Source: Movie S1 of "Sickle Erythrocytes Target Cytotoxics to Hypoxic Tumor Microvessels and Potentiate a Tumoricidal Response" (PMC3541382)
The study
The authors infuse red cells from sickle cell patients (SSRBCs) or healthy donors (NLRBCs) into mice carrying 4T1 mouse mammary carcinoma, follow where the cells go, and test them with pro-oxidant drugs against the tumour.

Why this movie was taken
It shows infused red cells directly in living tumour vessels. 4T1 cells were implanted in a dorsal skin-fold window chamber in female athymic nude mice and filmed 8 days later by intravital video microscopy. The human red cells, given by tail vein, are labelled with the fluorescent dye DiI and appear bright in the grey image. The file is a series of clips with title cards, not one continuous recording: SSRBCs (first card "SRBC-1 5min") at about 5, 20 and 30 min after infusion, then NLRBCs at 30 min. Stated magnification is 10×, but 20× for the 30 min SSRBC clip. In the 5 min clip, the caption calls a circular dark area at the top the relatively avascular tumour core. Frame interval and scale bar are not given.

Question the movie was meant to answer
How do sickle and normal red cells behave in tumour vessels during the first half hour after infusion, and does their behaviour differ?

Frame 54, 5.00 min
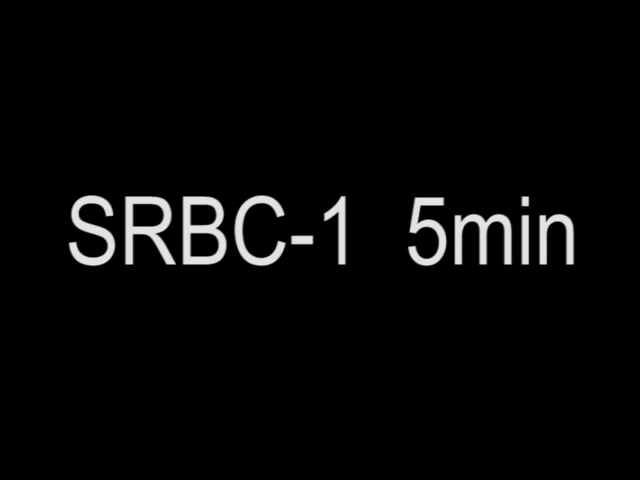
The system is the blood supply of a young 4T1 mammary tumour, grown for 8 days under a skin-fold window in a mouse that lacks T cells and so tolerates the graft, with human red cells added to its circulation. Normally a red cell deforms its membrane and squeezes through capillaries without sticking to the endothelium. Sickle cells carry haemoglobin S, which polymerises when it gives up oxygen. From other work, this stiffens the cells, and many also display adhesion receptors such as ICAM-4 and BCAM/Lu that bind activated endothelium or exposed matrix. Tumour vessels are typically tortuous, slow-flowing and poorly oxygenated, conditions that should favour both polymerisation and adhesion. DiI sits in the membranes of the infused cells, so it reports their position, while the mouse's own red cells remain unlabelled. The experiment asks whether sickle cells pass through or are held up; normal human cells control for simply being larger, foreign and dye-labelled.

No tissue is visible yet: this card only announces sickle cells about 5 min after infusion. By then, several circulation times should have mixed the cells through the mouse's blood, but whether any have stopped in tumour vessels cannot be judged from this frame.

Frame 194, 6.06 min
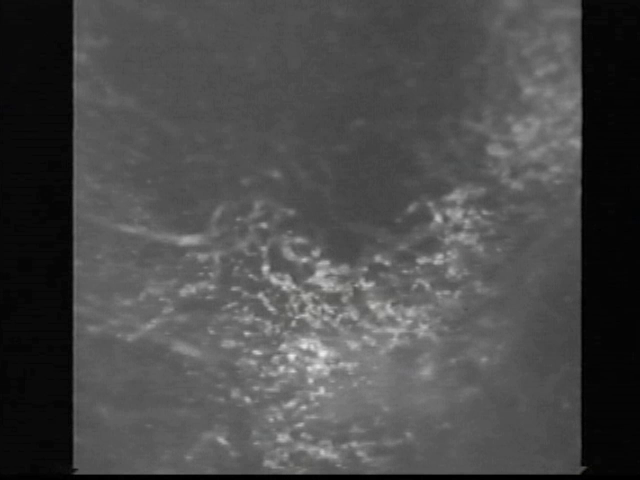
Labelled sickle cells have reached the tumour and are concentrated in the vessels around its core. DiI signal forms a dense, curved band of short, twisted and looped segments bordering the dark region that the caption calls relatively avascular, while the core itself holds almost none. Red cells can go only where perfused vessels lead, so the pattern partly maps the new, tortuous vessels at the tumour margin. In other tumours, hypoxic cells release VEGF, which drives such sprouting where the tumour meets host tissue.

Within the band, signal is broken into bright grains and clumps, whereas a straighter vessel leading toward it carries a smoother streak. The clumps could be sickle cells stuck to endothelium or jammed in narrow segments, and the streak could be cells moving too fast to resolve. This single view cannot separate arrest from slow flow through many small vessels; grains that stay put in later frames would support arrest.

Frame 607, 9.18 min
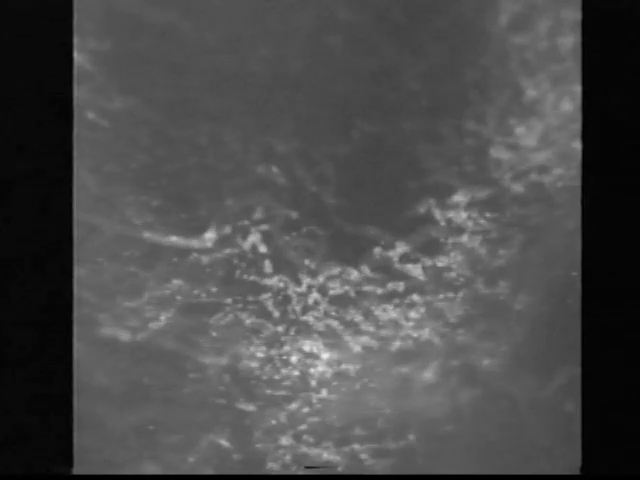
The sickle cells are now split between moving and held-up populations, so tumour vessels are still perfused while parts of the network retain cells. In the straighter vessel leading into the band, trains of cells travel toward the tumour, around the bend and into the loops at the core margin, so this vessel is feeding the band. Their speed varies two- to threefold within the interval, and one packet slows at the bend before faster cells follow. The bright knot that ends the interval there may be another such pile-up. Loops at the core margin brighten and fade as trains enter them, so cells there are being exchanged.

Deeper in the band, the brightest cluster and many surrounding grains keep the same positions while the loops change completely, as expected if cells have adhered or lodged. A slow vessel that continually refilled should let its grain pattern drift, and this cluster's barely does. Adhesion and sickling would both slow transit, but neither is reported by DiI. The core remains almost unlabelled, consistent with few perfused vessels there.

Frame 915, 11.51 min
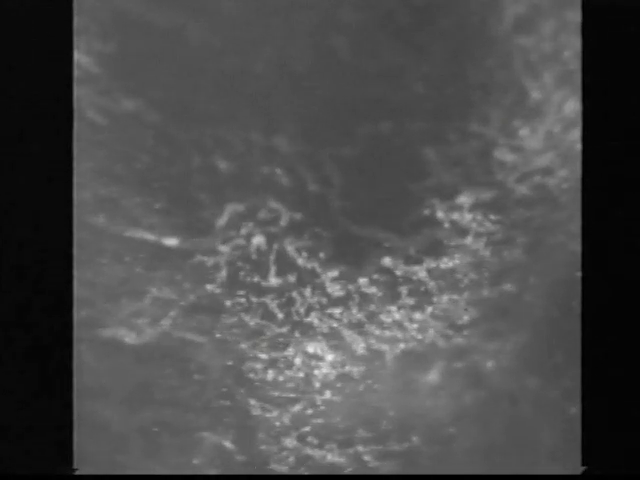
The margin vessels are still carrying sickle cells in separate packets, but their flow is stop-and-go. The knot at the bend moves on as a long packet that creeps through the arch of the loop for about half of this interval, close to stalling, and is then replaced within a few samples by faster trains. DiI signal builds up at the bend again, and the feeding vessel ends the interval at about its slowest, roughly a third of its fastest speed. Nearer the core, a short column of cells enters a margin vessel, stands almost still, then clears. Slow and fast spells therefore alternate without a lasting plug. Temporary crowding by stiff cells downstream, or the pressure swings known from other tumours, could cause this.

The loops fill in changing combinations as these packets pass; dim gaps may simply hold plasma or unlabelled mouse cells. Deeper in the band, the brightest cluster persists throughout, strengthening the case for local retention by adhesion, sickling or both. The held area does not clearly spread, so this interval by itself gives no evidence of progressive occlusion.

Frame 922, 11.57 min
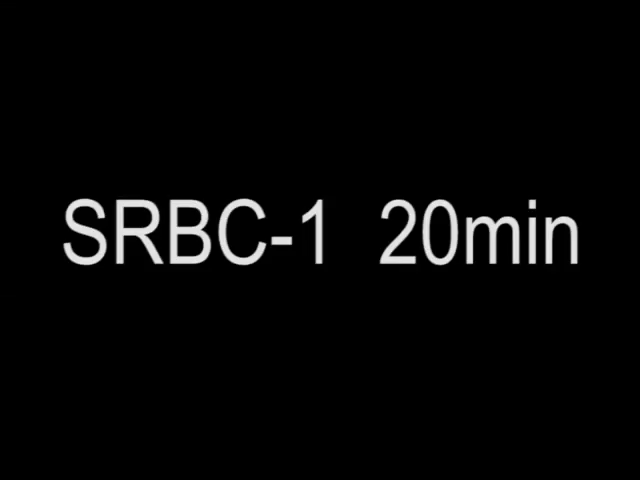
The early sickle-cell clip ends with margin vessels still perfused: the bright-tipped train advances slightly toward the loops, while the deep cluster and most surrounding grains hold their places. The card then jumps to about 20 min after infusion, so what the cells did in between was not recorded.

One correction: the card shows that the running labels are not true times after infusion, and the first clip's duration is unknown. The cluster's persistence therefore shows retention only over that clip, perhaps briefly, which weakens the case for firm arrest.

The gap matters because haemoglobin S in held-up cells could keep losing oxygen and polymerising, and stuck cells could catch later arrivals. Meanwhile, from other work, the spleen and liver remove rigid or foreign red cells from circulation. If cells have adhered, fixed DiI clumps should remain or grow even as moving trains thin out; if flow was merely slow, the clumps should fade along with the circulating cells.

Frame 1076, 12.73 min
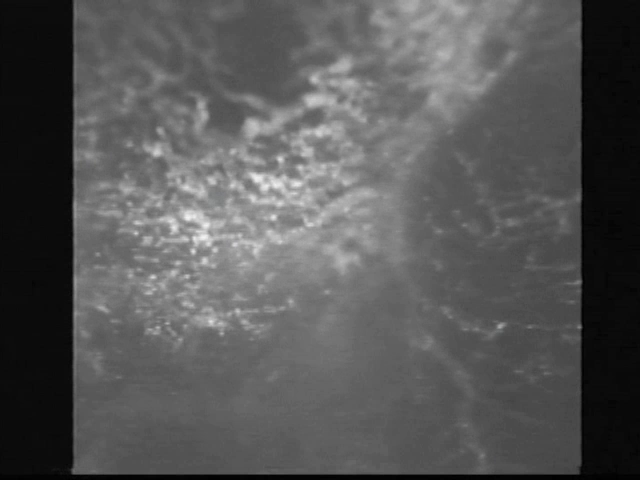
Fifteen minutes on by the title cards, sickle cells still crowd the same part of the tumour. The view has been moved, but the band beside the core in the first clip reappears here with its vessels and brightest cluster in matching positions, so the two times can be compared directly. The arched loop that earlier carried bright trains is now faint, whereas the mesh deeper in the band is packed with bright grains and clumps. Labelled cells have probably shifted from streaming through margin loops to sitting in the mesh, or the supply of circulating labelled cells has fallen while held ones remained. The whole view, including the core, is somewhat brighter than before, so brightness alone cannot show that more cells are present.

Outside the mesh, beyond the tumour's edge, thin branching vessels carry only scattered beads, probably single cells or small groups. This contrast fits preferential retention in tumour vessels, where low oxygen could promote sickling and activated endothelium could promote adhesion, although the mesh also simply has more vessels. One still cannot show flow, and the parallel streaking of grains may come from the video itself.

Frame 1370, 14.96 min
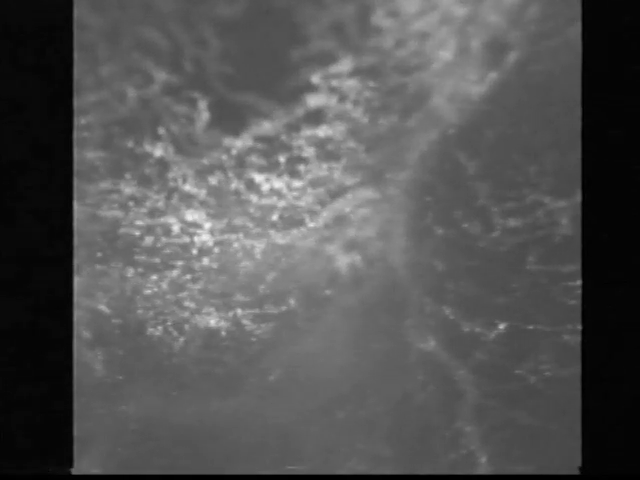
Most sickle cells in this clip are being held in place, and more of this mesh is now fixed than at 5 min. In the part of the tumour seen in both clips, steadily bright spots cover roughly 40-60% more area than before, and about two-thirds of the earlier ones are still occupied. The margin loops, whose contents changed constantly in the first clip, now barely vary. This meets the earlier test: fixed clumps have remained and spread while moving trains thinned out, as expected of cells that adhere or jam and catch later arrivals. A change of focus could account for some of the difference. In other window-chamber work, sickle cells also stuck within minutes and progressively blocked inflamed vessels (PMC4203776).

Flow has not stopped. Labelled blood moves slowly along a broad vessel on the tumour's outer border, away from the mesh, and a narrow vessel carries cells creeping into the mesh. At the core's edge a rounded knot thins into a strand as its cells are pushed onward. Beads in the thin vessels outside the mesh stay put, so retention is not confined to it. Within this short clip the fixed pattern itself neither spreads nor clears, and whether polymerised haemoglobin or adhesion holds the cells remains unresolved.

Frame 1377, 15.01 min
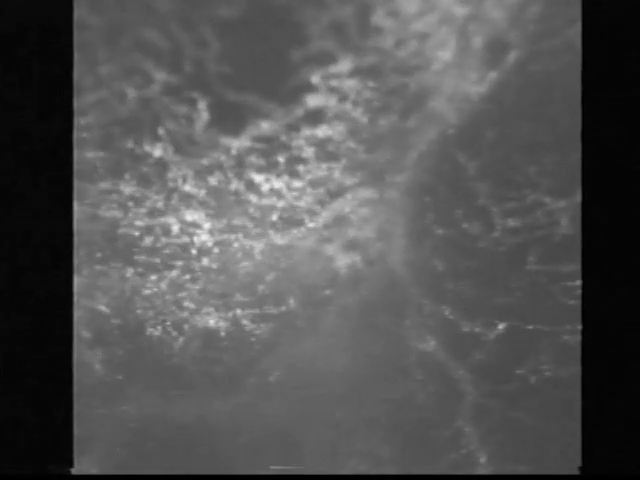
The sickle cells show no clear redistribution over this brief interval. Clumps throughout the mesh and beads in the thinner outlying vessels keep their arrangement, and the narrow strand at the core's edge neither refills into a knot nor moves on. The slight brightness differences are too small to show cells arriving or leaving.

This agrees with the retention already seen in this clip but adds little to it, because even slow-moving cells might shift very little between such closely spaced samples. The smoother vessel along the mesh's lower border also looks the same, but steady flow of unresolved cells could keep its DiI signal constant, so an unchanged appearance does not prove that its blood has stopped. The stationary grains are therefore the better evidence for held cells, whether by adhesion or by rigid cells lodging.

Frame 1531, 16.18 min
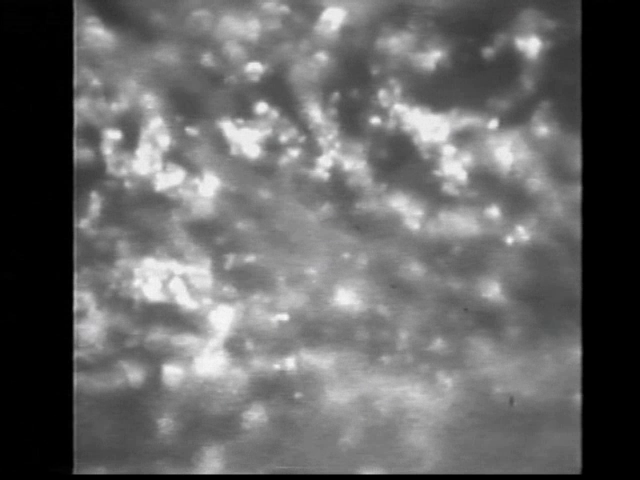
By the 30 min card, sickle cells remain abundant in tumour tissue, and many are gathered into compact groups rather than spread evenly through the blood. At this doubled magnification, DiI signal resolves into small round beads, probably single cells or tiny groups, beside much larger solid clumps. Some clumps are elongated or bent, as if cells had packed a short length of vessel, while neighbouring stretches hold little label.

Such packing would be expected if adherent or rigid sickle cells narrowed the lumen and trapped those behind them, with stagnant blood losing more oxygen and favouring further polymerisation. Slow blood pooled in wide, tortuous vessels, or cells leaked from fragile ones, could look similar.

The larger, brighter clumps cannot be read as growth since 20 min, because magnification and overall brightness have changed and the field cannot be matched. This first view also cannot show whether the clumps are fixed; later frames of this clip must test that.

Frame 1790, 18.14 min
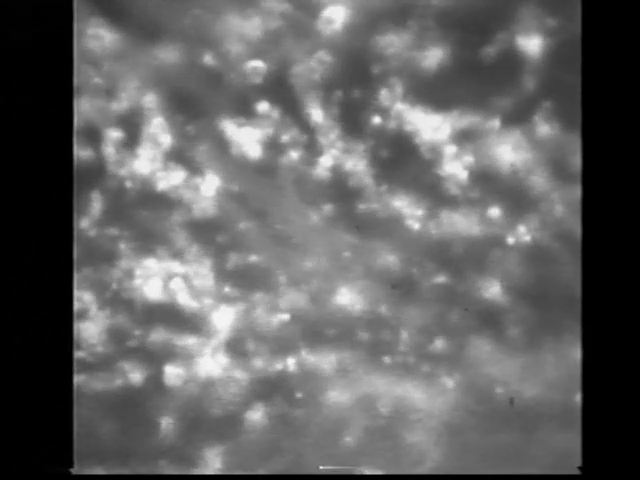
The larger groups of sickle cells are being held in place, while other cells keep flowing between them. Every large clump, including the bent one that seems to pack a short vessel, keeps its outline and position throughout the clip, as does a small cluster of beads near the margin of the packed region. Pooled but flowing blood should have rearranged these groups, so adhesion or mechanical lodging is now more likely, although cells that had leaked into tissue would also stay still.

Between the clumps, in the sparsely labelled area, single cells and small groups follow one another along a hairpin vessel: they run out along one arm, turn, and come back along the other. Several groups complete the trip, so this tortuous vessel is open and narrow enough to carry cells almost in single file. One cell sits on the route for about the first quarter of the clip and then moves off, so arrest can be brief. Close to the hairpin's turn, a short row of cells creeps very slowly, perhaps in a nearly blocked branch. Sickle cells in the same small area are thus fixed, creeping or flowing freely. The clumps do not visibly grow, and the passing cells do not visibly join them, so this clip shows sustained retention with perfusion continuing around it.

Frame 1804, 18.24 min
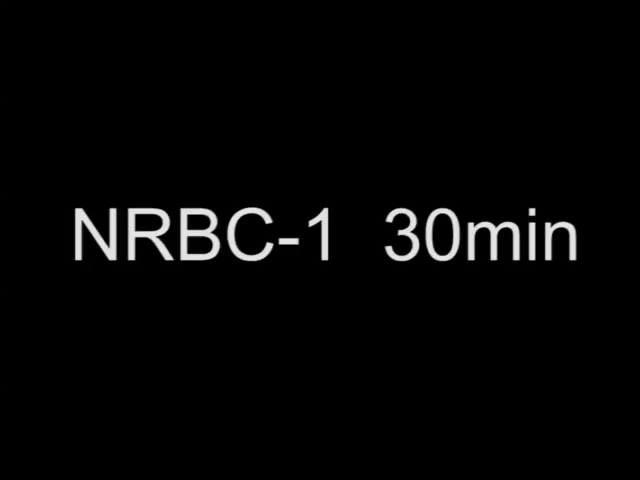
The sickle-cell series ends with its clumps still held: in the last view every group, including the bent one, keeps its place, and the slight brightening affects the whole field, so it does not show new cells arriving. The card now turns to normal human cells at the same nominal 30 min.

These cells share the human origin, the DiI label and a volume roughly twice that of mouse red cells, but they carry haemoglobin A, which does not polymerise in poorly oxygenated vessels, and from other work they adhere only weakly. If size, foreignness or sluggish tumour flow caused the retention, normal cells should also form fixed clumps. If sickling or adhesion caused it, they should keep moving and leave few stationary grains. Sparse label alone would be ambiguous, since clearance from the blood could produce it. The stated 10× magnification, against 20× in the last clip, makes the 20 min sickle clip a fairer comparison for clump size.

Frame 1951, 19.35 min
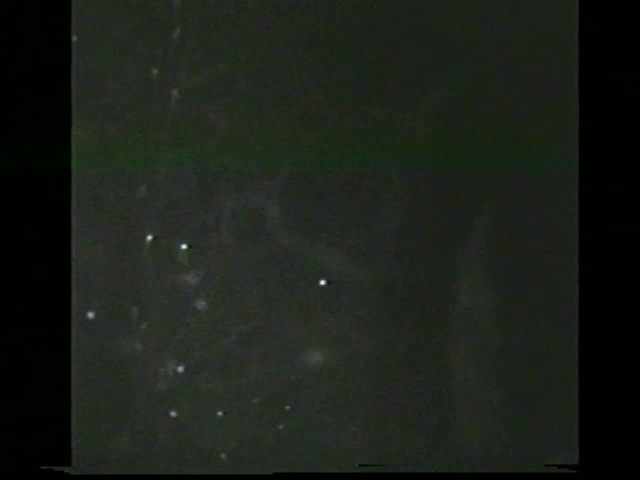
Normal human red cells have not packed this tumour bed at the nominal 30 min: DiI signal appears as scattered single beads, with none of the dense mesh or solid clumps seen with sickle cells. Because haemoglobin A does not polymerise and normal cells deform and adhere little, most would be expected to pass through even slow, poorly oxygenated vessels. The contrast with the 20 min sickle clip, at the same stated magnification, argues against cell size or foreignness alone causing the packing.

A curved segment and a broad vessel-like band carry only a faint, smooth glow, which could be cells streaming too fast to resolve or merely background fluorescence. A few beads line up along a thin, straight track, probably a small vessel.

Sparse label could also reflect clearance, a lower dose, weaker labelling or a poorly vascularised field. One view cannot show whether the sharp beads are caught or passing; later frames must test that.

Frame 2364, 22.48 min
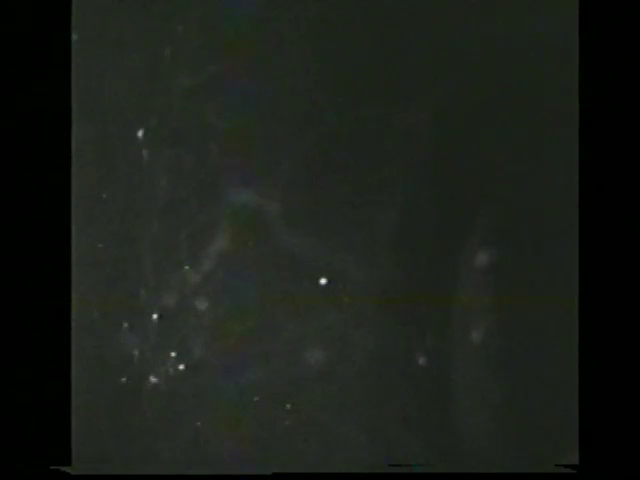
Normal human red cells are mostly passing through this bed at the nominal 30 min, and their routes can be followed. In the broad vessel blurred cells travel one way; in the long straight vessel on the other side of the field, beads travel the opposite way in several lanes. Fine vessels between them carry single cells from the broad-vessel side into the straight vessel, several times more slowly. The straight vessel therefore collects from capillaries and is probably a venule, with the broad one perhaps the supply. The curved segment brightens and fades as its blurred contents change.

Some cells are caught, and several are let go. One bead in mid-field and one in the lower cluster hold position throughout. A third, at the tissue edge, stays for most of the interval and then vanishes. Most telling, a cell halts beside the mid-field bead, creeps, then moves on; two others follow its path in single file, and all three run past the lower-cluster bead toward the straight vessel. Their brief gathering there is traffic, not a growing clump.

Normal cells can thus stop singly, perhaps in narrow lumens or by weak adhesion, yet later cells are not trapped behind them. This supports sickle-specific packing, though the orderly vessels here do not resemble the sickle field's tumour margin, and dose may differ.

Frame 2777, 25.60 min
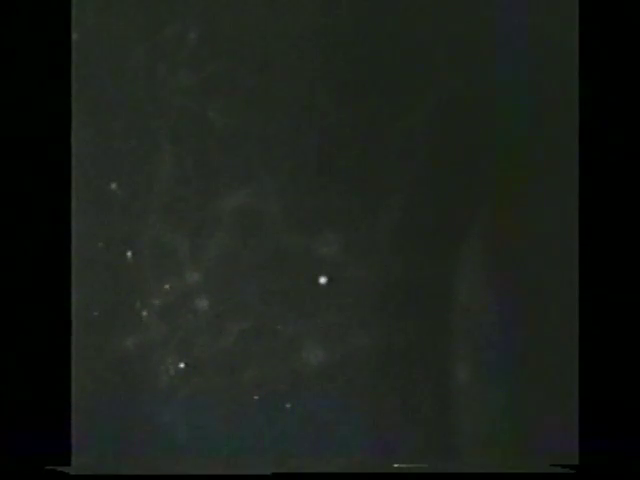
Normal human red cells keep flowing through this bed, and the few that are held still do not collect others. The main event is a dense train of cells that enters the straight vessel from beyond the field, runs its full visible length in the same direction as before, and leaves. In a widely spaced sample it looks like a tight group, but the cells keep their pace in several lanes, so this is a passing pulse and not crowding behind an obstruction. Some beads are drawn out along the vessel by movement during exposure. The curved segment fades from its earlier glow and the broad vessel carries few distinct cells, as expected when labelled cells arrive unevenly.

The mid-field bead and one bead in the lower cluster stay put, while the cells that had gathered around the latter have travelled on. A small cell lodged at a branch near the blurred spots also moves off early in the interval. Several blurred spots persist, probably held cells below the focal plane, or vessels seen end-on and continually refilled, so some retention is easily overlooked. Even so, nothing resembles the solid sickle-cell clumps, which fits haemoglobin A cells staying deformable and weakly adhesive, though DiI reports neither property.

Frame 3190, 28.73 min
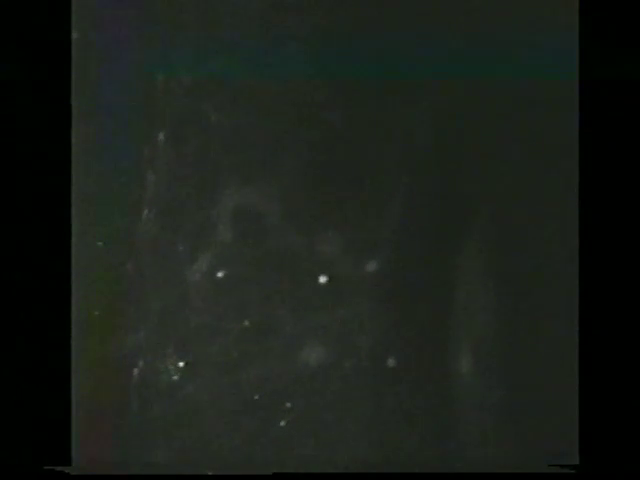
Normal human red cells are still arriving and leaving at the end of this interval, and even some that had been held are released. Sharp single cells crossing near the lower cluster, beside the mid-field bead and below the curved segment are following fine vessels toward the straight vessel at a steady pace. Beads keep running along the straight vessel in their earlier direction, blurred cells come and go in the broad vessel, and the curved segment's arch brightens again, so its earlier fading was uneven delivery of label, not lasting loss of flow.

One of the two neighbouring blurred spots, fixed since the start of the normal-cell clip, disappears abruptly, within one sampling step, while blurred signal streams through the adjoining vessel. A long-held cell, or a small group, has probably been dislodged. The other spot only fades gradually. At about the same time, a sharp cell pauses at the branch just beside them, then moves on toward the straight vessel.

The mid-field bead, the lower-cluster bead and two tiny spots below them stay fixed, with no lasting build-up around them. The tiny spots never change at all and might be debris. Flow past fixed single cells, and release of others, fits haemoglobin A cells remaining deformable and only weakly attached.

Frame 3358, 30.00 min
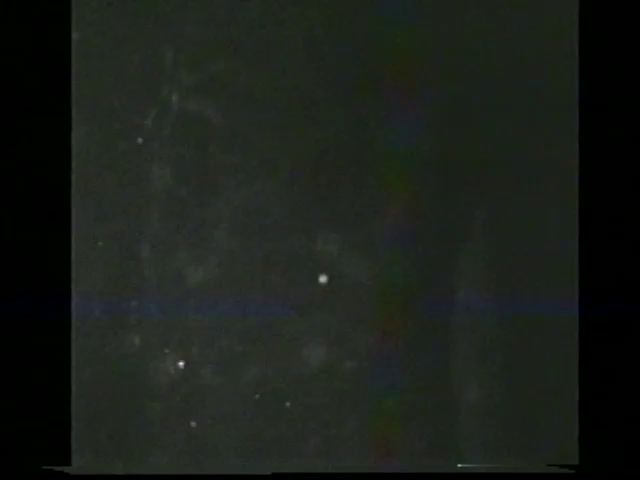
Normal human red cells are travelling through at least two fine vessels here, and one seems to pass the held mid-field cell without joining it. On the upper path, a blurred cell approaches from the broad-vessel side, merges briefly with the mid-field bead, reappears beyond it and continues toward the straight vessel. Two others move along lower paths in the same general direction, in shorter, fairly even steps. That is what deformable cells in single file through perfused capillaries should look like, and it is the same broad-to-straight direction that earlier cells took.

Because the passing cell slips by without pausing, the mid-field bead probably does not fill that lumen: it may be stuck to one wall, in a separate vessel at another depth, or outside the blood. True speed cannot be given.

The straight vessel fills with a last burst of beads, still moving in the same direction, then empties to faint strands, while the mid-field and lower-cluster beads and the tiny spots stay fixed. Unlike the sickle clumps, the held cells gather no others, although fewer labelled cells are visible at any moment to be caught.

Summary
Human red cells carried into the mouse's vessels either deform and pass through or are held. From other work, deoxygenated haemoglobin S stiffens sickle cells and their surface receptors bind endothelium; DiI reports neither, only cell position.

In the clip carded 5 min (labels about 6–11.5), sickle cells filled vessels around the nearly unlabelled core. Trains ran from a feeding vessel into margin loops in stop-and-go fashion, while a deeper cluster stayed put. The 20 min clip (labels 12.7–15) shows the same region, shifted: the fixed pattern covered roughly 40–60% more area and the loops were nearly quiet, although a border vessel, an inner vessel and a knot at the core's edge still moved. At 30 min (labels 16.2–18.2, another magnification, field not matched), large clumps stayed fixed while cells ran round a hairpin vessel between them.

Normal cells at 30 min (labels 19.4–30) crossed fine vessels in single file and joined a straight, probably venous vessel carrying repeated trains. A few single cells stayed, several were released, and no lasting clumps formed. Running labels are not times after infusion, and clip durations are unknown.

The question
The movie answers largely, with limits. Sickle cells were held in clumps within the first minutes, and more of the same mesh was fixed at 20 than at 5 min, with some flow continuing. Normal cells mostly passed. The loops and deep cluster from 6.06 to 11.51 min, the same place from 12.73 to 14.96 min, and the moving single cells from 19.35 to 30.00 min show this best. Probably more than a hundred labelled normal cells passed along the straight vessel, so their failure to clump was not simply lack of arrivals.

Other window-chamber work agrees: sickle cells adhered within minutes and progressively blocked inflamed vessels, and normal cells hardly stuck (PMC4203776). The frames do not separate adhesion from sickling or, for some clumps, leakage. Focus may differ between the 5 and 20 min clips, and overall brightness does. The normal-cell field is much dimmer, has orderly vessels and no recognisable core, so vessel type, dose and labelling could contribute to the difference.

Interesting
1. Between 5 and 20 min the same vessels change from busy to still: margin loops stop exchanging cells while fixed spots spread, about two-thirds of the earlier ones still being occupied. Held cells may narrow lumens, slow the blood and so promote more sickling; alternatively, fewer labelled cells may be circulating by then. I am fairly sure of the change, less of its cause. Continuous imaging of one fixed field with a plasma tracer would decide.

2. Fixed, creeping and freely flowing sickle cells lie side by side at 30 min, and one cell stops and then moves off. Individual cells, or individual vessels, must differ in how strongly they hold. I am confident of the coexistence, not of its basis. Sorting cells by density or adhesion receptor before infusion, or blocking ICAM-4 or BCAM/Lu or haemoglobin S polymerisation, with labelled endothelium to exclude leakage, would test this.

3. Normal cells also stop, yet several are released: one halts, creeps and leaves with two followers, and a spot held for most of the clip vanishes in one step. The difference from sickle cells may lie less in being caught than in staying caught and trapping others. Confidence is moderate, because few events were seen. Measuring dwell times for both cell types in one matched tumour field, dose-matched and with mouse red cells as a control, would test it.

